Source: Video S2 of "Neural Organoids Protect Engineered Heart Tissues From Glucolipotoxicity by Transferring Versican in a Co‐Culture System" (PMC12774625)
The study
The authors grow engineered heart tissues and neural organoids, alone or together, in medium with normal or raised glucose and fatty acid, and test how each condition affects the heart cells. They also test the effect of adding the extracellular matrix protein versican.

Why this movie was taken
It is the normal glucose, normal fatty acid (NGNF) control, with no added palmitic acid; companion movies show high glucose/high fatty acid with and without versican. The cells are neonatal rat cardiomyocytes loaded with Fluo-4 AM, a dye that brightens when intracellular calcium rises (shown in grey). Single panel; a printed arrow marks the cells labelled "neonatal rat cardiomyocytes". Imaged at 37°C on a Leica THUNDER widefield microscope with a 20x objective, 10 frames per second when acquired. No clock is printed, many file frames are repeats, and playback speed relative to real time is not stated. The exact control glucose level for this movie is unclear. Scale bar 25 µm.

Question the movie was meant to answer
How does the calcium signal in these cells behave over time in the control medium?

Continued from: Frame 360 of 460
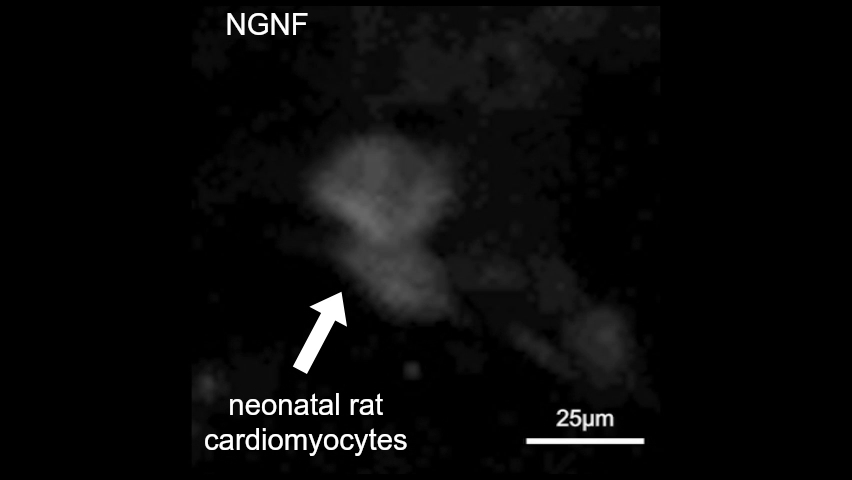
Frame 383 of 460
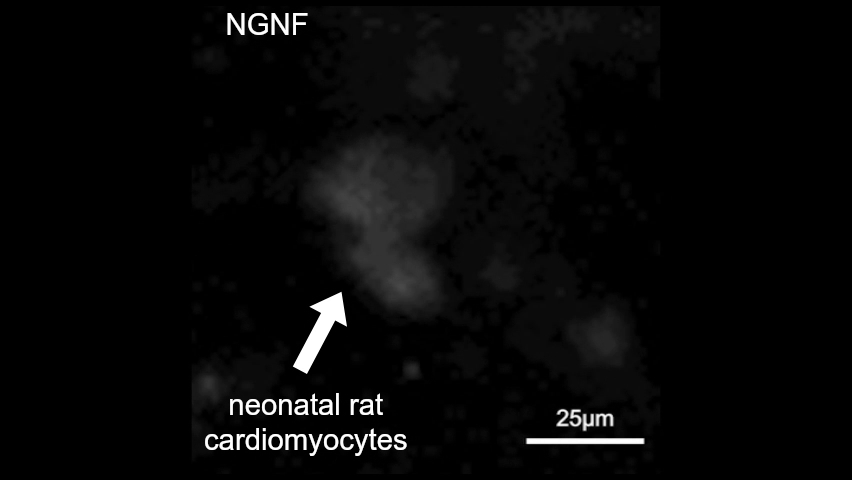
The cardiomyocytes bring the eleventh transient to its peak and then clear most of it, with no second release before the current frame. Fluo-4 rises slightly further, most in the lower lobe, and holds for several file frames. It drops most clearly between about 11 and 15 file frames after the previous frame, then keeps falling toward its usual low. The upper lobe's widened outline shrinks back over the same stretch, so relaxation and calcium clearance again run nearly together. The lower lobe's extended tip draws back while Fluo-4 is still near its peak, which may be the clearest sign of shortening, though refocusing could do the same.

Late in clearance, the side of the upper lobe away from the edge band stays dimmer than the rest. A nucleus that empties slowly should by now stand out against its surroundings, so thinner cytoplasm or less dye explains the dim patch I noted there better than delayed nuclear calcium.

As the cells relax, signal runs continuously through the neck between the lobes, with no boundary resolved. Two coupled cells remain likely, but one constricted cell is still possible.

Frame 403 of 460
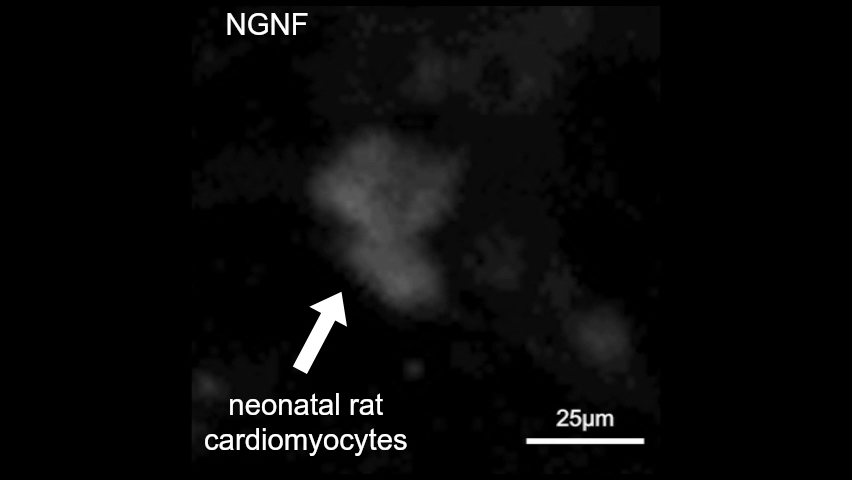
The cardiomyocytes empty the eleventh transient and fire a twelfth, now in its early recovery. Fluo-4 dims a little further in both lobes and nearly levels off for several file frames, then jumps within about three, roughly 35 after the last upstroke. The low before it resembles earlier lows, so this control group still restores its diastolic level before each release, with no visible lengthening of the beat.

By the first full step of this upstroke, the upper lobe is rounded and bright along both edges, but the lower lobe is already strongly raised too. Any lag between them is therefore short, probably within those few file frames, and this beat does not help separate delayed coupling from refocusing. The upper lobe now stretches toward its far corner while still well above its low, which could be early relaxation or a pull from outside the cell.

The neighbour's process, the cells around the dark oval and a faint patch between pair and neighbour all appear in the same step, supporting activation of a wider coupled group.

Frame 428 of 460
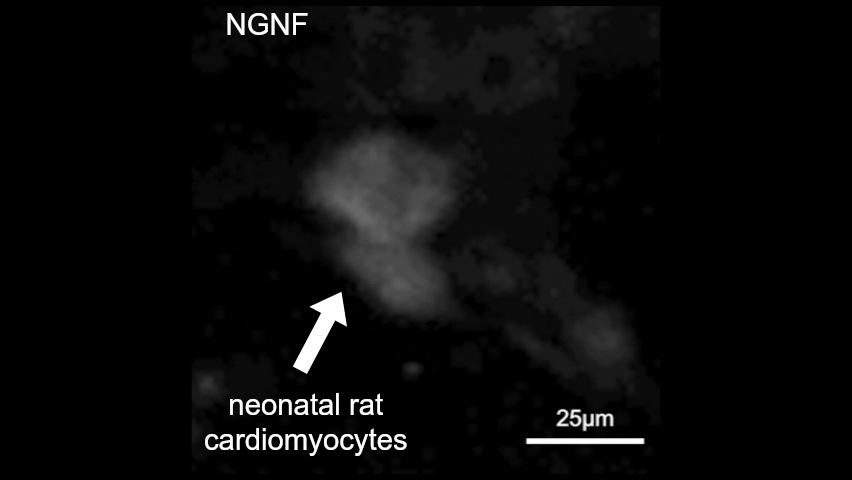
The cardiomyocytes clear the twelfth transient and fire a thirteenth, now on its upstroke or near its peak. Fluo-4 falls most between about 4 and 12 file frames after the previous frame, flattens near its usual low, then jumps in both lobes within about four. Across the thirteen upstrokes seen, the average spacing is about 33 file frames, so the control group keeps a steady rhythm and restores its diastolic level each time.

The upper lobe is again rounded and bright along both edges. The lower lobe has risen strongly too, so any lag is again short. The neighbour's process reappears, aimed at the lower lobe's tip, still without a resolved junction.

One faint patch beyond the upper lobe stays visible through the low because its resting signal is higher than that of the cells around it. It nevertheless joins the beat: its signal climbs by about half at the upstroke, as on earlier beats, and most of that comes slightly after the ring of cells around the dark oval has risen. A short conduction delay or movement into focus could explain the delay.

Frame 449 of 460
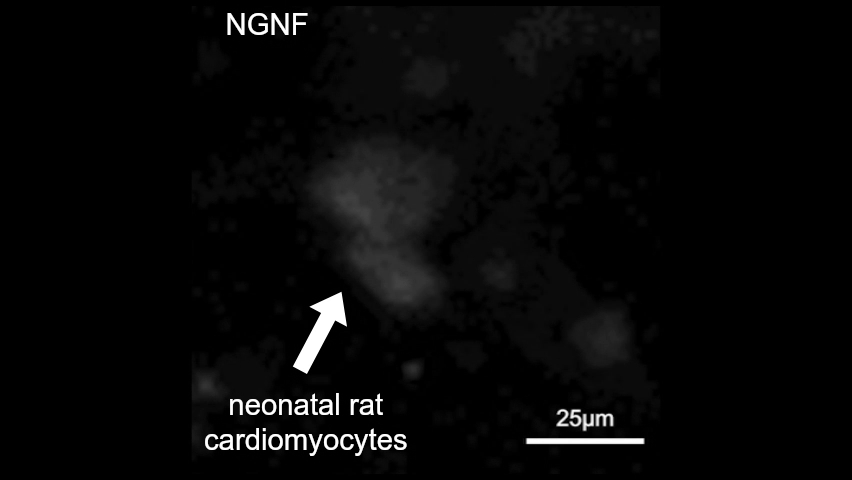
The cardiomyocytes carry the thirteenth transient through its peak and clear most of it, with no second release on the way down. Fluo-4 holds or rises slightly for about three file frames, drops clearly by about seven, then declines steadily to near its usual low, as expected for SERCA and the sodium–calcium exchanger working without renewed entry. The late beats thus resemble the early ones: the control cells keep a steady rhythm, with no visible build-up, and the slight fall of peaks and lows is shared with the non-beating specks, as bleaching would give. Fluo-4 alone gives neither absolute calcium nor, here, a confirmed rate in real time.

The neighbour's process fades first, while the neighbour's body and the cells around the dark oval are still bright and then decline together with the pair. The patch beyond the upper lobe dims along with them, losing about a third of its signal by now, and stands apart again only because its surroundings start from a lower level. It therefore follows the shared beat.

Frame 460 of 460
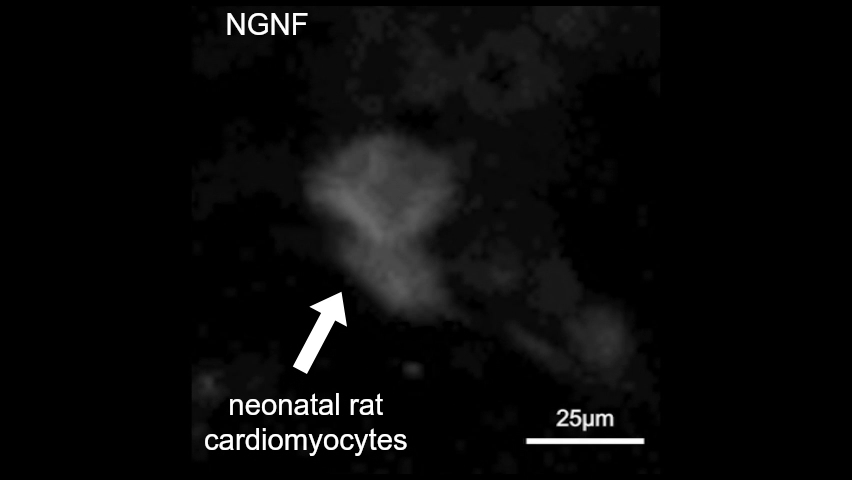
The cardiomyocytes drain the last of the thirteenth transient and fire a fourteenth, and the movie ends with calcium still high. Fluo-4 sinks slightly further in both lobes for about six file frames, with no visible ramp, then jumps within about three. This upstroke comes about 33 file frames after the last, matching the average. In the control medium, then, these cells cycle calcium at a steady rhythm, with abrupt release, slower removal and a return to a similar low each time. Whether fuel overload or versican alters this needs the companion movies.

The upper lobe rounds up, widens and brightens strongly first, while the lower lobe gains a little more afterwards, again fitting a short lag or refocusing. The lower lobe's tip extends toward the neighbour's process, which reappears with the cells around the dark oval. That supports shared activation, although neither gap-junction coupling nor the pacemaker's location can be established here. The speck below does not brighten with them.

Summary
Neonatal rat cardiomyocytes beat by letting calcium into the cytosol and then removing it. In heart cells generally, membrane entry triggers store release and contraction, and SERCA and the sodium–calcium exchanger then restore the low. Fluo-4 shows the cytosolic side of this cycle.

The movie opens just below the peak of a transient. The arrowed cells then fire fourteen upstrokes, the first at frame 34 and the last near frame 458, 33 file frames apart on average with a range of about 30 to 35. Each rise takes only a few file frames. A brief peak follows, then a clear drop and a slower tail to a similar low. The upper lobe rounds up and widens at each upstroke, and its outline returns roughly as Fluo-4 falls. The neighbour and fainter cells rise in step, so activation is probably shared, though the pacemaker's location is unknown. Late beats resemble early ones.

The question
In the control medium, calcium rises and falls in regular, repeated transients, with fast upstrokes, slower recovery and no build-up between beats. Frames 121 and 241 catch recovery, while 360 and 460 catch high calcium after a new upstroke. No beat is dropped, added or interrupted by a second rise, and peaks show no alternation. Peaks and lows both drift down by about 6 to 8% over the movie; the non-beating specks fade at least as much, so bleaching is the likely cause.

The movie answers the question clearly for rhythm and pattern, but only partly for kinetics and size. Each beat spans about twelve distinct pictures, which would be about 1.2 s if each is one acquired frame; that is not confirmed. Absolute calcium cannot be read, and only one small group is shown. The companion clips also beat regularly, about every 27 file frames in high glucose and fatty acid and every 37 with versican added, but one group per condition cannot show a treatment effect.

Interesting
1. The cells move with each beat, but the order of movement and calcium is unclear. The upper lobe's outline and Fluo-4 recover almost together, any difference being less than one picture. The lower lobe's tip extends at the upstroke and draws back while Fluo-4 is near its peak, which could be shortening that follows calcium, or refocusing. Faster imaging with edge tracking, and blebbistatin to block contraction, would separate them.

2. The lower lobe often peaks slightly later and its signal falls more slowly. This could mean two coupled cells with different calcium handling, or refocusing in one constricted cell. The slower fall is consistent; the later peak is at the limit of the frame rate. Faster confocal line scans with membrane and nuclear markers would help.

3. The neighbour and the cells beyond the upper lobe join each beat, including a patch that stays visible at the low and rises slightly late. The neighbour's thin process fades far sooner than its body, so it may move out of focus or clear calcium faster. Shared timing is well supported; these explanations are guesses. Connexin-43 and troponin staining, plus a gap-junction blocker, would test coupling.

